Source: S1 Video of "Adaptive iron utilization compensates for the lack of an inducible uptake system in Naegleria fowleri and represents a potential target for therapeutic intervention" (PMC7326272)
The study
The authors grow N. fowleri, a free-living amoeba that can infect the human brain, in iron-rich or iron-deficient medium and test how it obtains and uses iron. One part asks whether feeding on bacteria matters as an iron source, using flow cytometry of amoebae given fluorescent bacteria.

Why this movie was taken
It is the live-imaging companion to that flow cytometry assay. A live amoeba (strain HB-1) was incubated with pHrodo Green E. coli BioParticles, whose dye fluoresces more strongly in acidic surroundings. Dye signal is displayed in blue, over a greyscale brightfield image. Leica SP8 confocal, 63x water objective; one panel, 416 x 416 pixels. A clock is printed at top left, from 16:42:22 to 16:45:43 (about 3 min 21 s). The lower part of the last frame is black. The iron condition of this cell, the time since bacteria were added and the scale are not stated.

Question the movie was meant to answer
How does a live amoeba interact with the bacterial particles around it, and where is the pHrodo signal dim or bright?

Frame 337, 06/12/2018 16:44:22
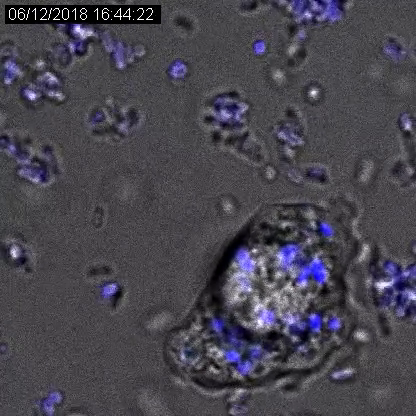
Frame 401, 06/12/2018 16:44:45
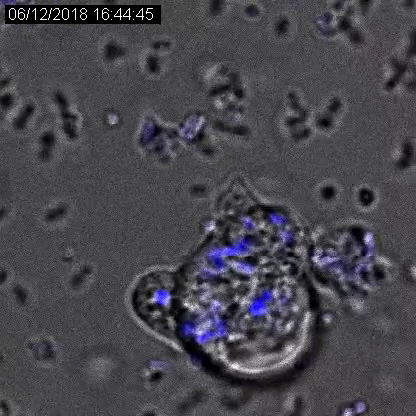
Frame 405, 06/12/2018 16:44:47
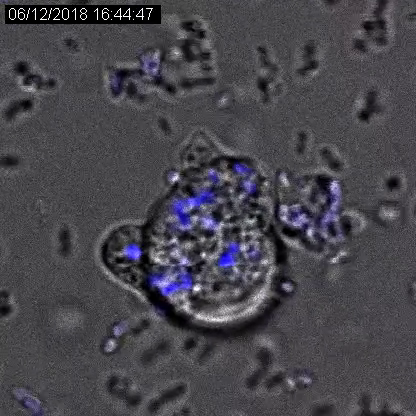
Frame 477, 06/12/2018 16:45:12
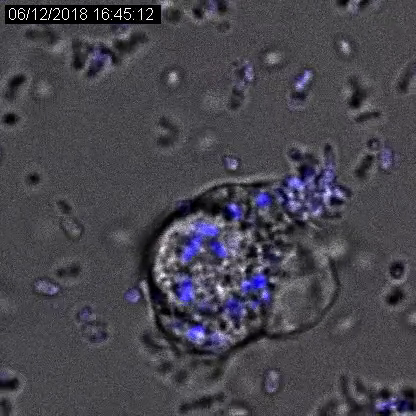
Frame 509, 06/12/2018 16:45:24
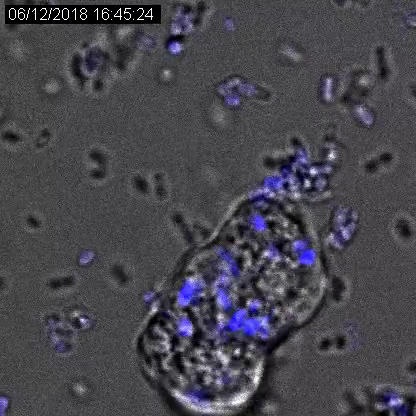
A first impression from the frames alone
New bulges tend to erupt as the previous one fills, as if one pressure source is handed from site to site. The bulge against the large clump floods with granules at about 16:44:35, within half a second of a larger eruption at the lower end. The bulge begun at about 16:44:56 fills by about 16:45:07, just as the flank bleb appears. That flank lobe is filling when the next lower-end bleb starts at about 16:45:18. The last three onsets are therefore roughly 11 s apart and alternate between lower end and side. Pressure-driven blebs from one shared cytoplasm could compete hydraulically, so that filling or cortical repair at one site releases pressure to the next weak site. Alternatively, a contraction rhythm could set the timing. The order is seen; the coupling is inferred from few events in one cell, and earlier bulges were less regular.

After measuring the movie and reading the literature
Sudden cytoplasm surges, not a bleb relay
In one crawling brain-eating amoeba, two of four sudden surges of the cell's contents flooded a clear bulge at almost the same moment as a new bulge opened beside it, but the suggested regular handing-over from site to site does not hold once every bulge is counted.

The tests that would settle the cause, namely more cells, a cortical actin or myosin marker and an inhibitor, cannot be run: this is one cell in one brightfield movie with no companion. What follows is timing only.

A crawling Naegleria pushes out smooth, granule-free bulges, and granular cytoplasm follows. The first reader saw these in turn and proposed one pressure source passed from site to site about every 11 s.

The bulges are real. The one facing the bacterial clump opens at frame 358, stays clear for about 5 s, and floods between 372 and 373, within a frame of a larger bulge at the lower right. Clear bulges follow at 432, 462 and 489.

The rhythm is not. Counting every bulge adds 469, 498 and about 508. The late intervals become 10.8, 2.5, 7.2, 3.2 and 3.6 s, and the sites do not alternate. Filling is slow in these late bulges, and something is filling in 71% of the frames, so all three late onsets would fall in a filling period by chance about a third of the time.

What stands out is four bursts of granule motion, at frames 135-141, 224-227, 372-376 and 507-511. They are the only bouts outside stage moves at every cut-off from 1.2 to 2.0 px per frame; lower cut-offs add brief weak peaks, mostly when a bulge opens. The background shows no matching jump. Two of the four bursts pair the flooding of a waiting clear bulge with a new bulge beside it. The order differs: at 225-227 flooding leads by one or two frames, at 372-373 the new bulge is level or one frame ahead. That mixed order speaks against a simple relay, though a frame is near the limit of the timing. The other two bursts show no clear pairing.

All four bursts follow a clear-bulge onset by 3.2-6.1 s (circular-shift p 0.02-0.04, window chosen after seeing the data). But of nine clear-bulge onsets, four had no burst within 18 frames, so a bulge does not reliably lead to a surge.

The source paper uses the movie only to show phagocytosis, and the figures of that experiment do not deal with movement. Blebbing is known in N. gruberi. Shared pressure between bleb sites is also known: a review reports that in Entamoeba and L929 cells one bleb reduces later ones, while in melanoma cells sites act independently.

The bulges and the 372-373 coincidence are confirmed; the relay and the 11 s timing are not supported. What is left as new is small: flooding paired with a neighbouring eruption in 2 of 4 surges of one cell, cause unknown.

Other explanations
Relay (filling of one bulge releases or redirects pressure to the next): about 15%. For: at 225-227 flooding precedes the new bulge by 1-2 frames. Against: at 372-373 it does not precede it, and the late onsets fall when something is nearly always filling (chance about 0.35).
Contraction clock of about 11 s: about 3%. Complete late intervals run 2.5-10.8 s, and 2.5-47 s over the movie.
A clear bulge primes a later surge (wait, collapse of the old cortex, surge): about 15%. For: each of the four surges begins 9-17 frames (3.2-6.1 s) after the latest clear-bulge onset; circular-shift p 0.02-0.04 depending on window. Against: the window was chosen after seeing the data; of nine clear-bulge onsets five (123, 207, 358, 489, 498) are followed by a surge within 18 frames, and four (10, 432, 462, 469) are not, waiting 38 to 125 frames.
Focus or stage artefact: about 7%. Stage moves do fake flow and were excluded; the background is steady at the four surges. Some bulges may begin out of focus, so onsets are uncertain by a frame or two, which matters for the order at 372 and 225.

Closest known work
PMC12687775 (opened; N. gruberi preprint; journal version PMC13598255 not opened): Naegleria crawl with actin-free blebs and lamellar protrusions, with actin arcs left as remnants of the old cortex. Same: smooth eruptive bulges in Naegleria. Differs: other species; no timing between sites or internal flow bursts in the passages I read.
PMC9337749 (opened at passages; review): in L929 fibroblasts and Entamoeba histolytica one bleb's inflation reduces later blebs globally because pressure equilibrates fast (citing Tinevez 2009, Maugis 2010), while in melanoma M2 cells sites act independently (Charras 2005). Same: shared-pressure coupling. Differs: there coupling suppresses further blebs; here 2 of 4 surges pair flooding with a new bulge. Primary papers not read: two tried by PMC number were unavailable and Maugis 2010 was not found.
PMC5532237 (abstract only): cell geometry predicts bleb sites in Dictyostelium.
Left as new: only the timing of flooding with a neighbouring eruption, twice in one N. fowleri cell.

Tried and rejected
Whole-cell outline swallowed the dark halo and bacteria, so area gives no bulge times (mask used only for the cell interior). First dense-flow attempt returned no output; replaced by tile matching. Bulge onset against flow peak: above shuffle (p = 0.0005) but driven by the large surges, with some onsets taken from the same events; onsets at 207, 462 and 489 are only around the 70th percentile, so not used as proof of coupling. Texture at the lower-left (498) and lower-end (489) spots is noisy because of bacteria. My earlier 'same moment' for both paired events is narrowed: bulge level or one frame ahead at 372-373, 1-2 frames behind at 225-227. Repeated frames: none. Not possible here: other cells, myosin or actin imaging, inhibitor or osmotic test.

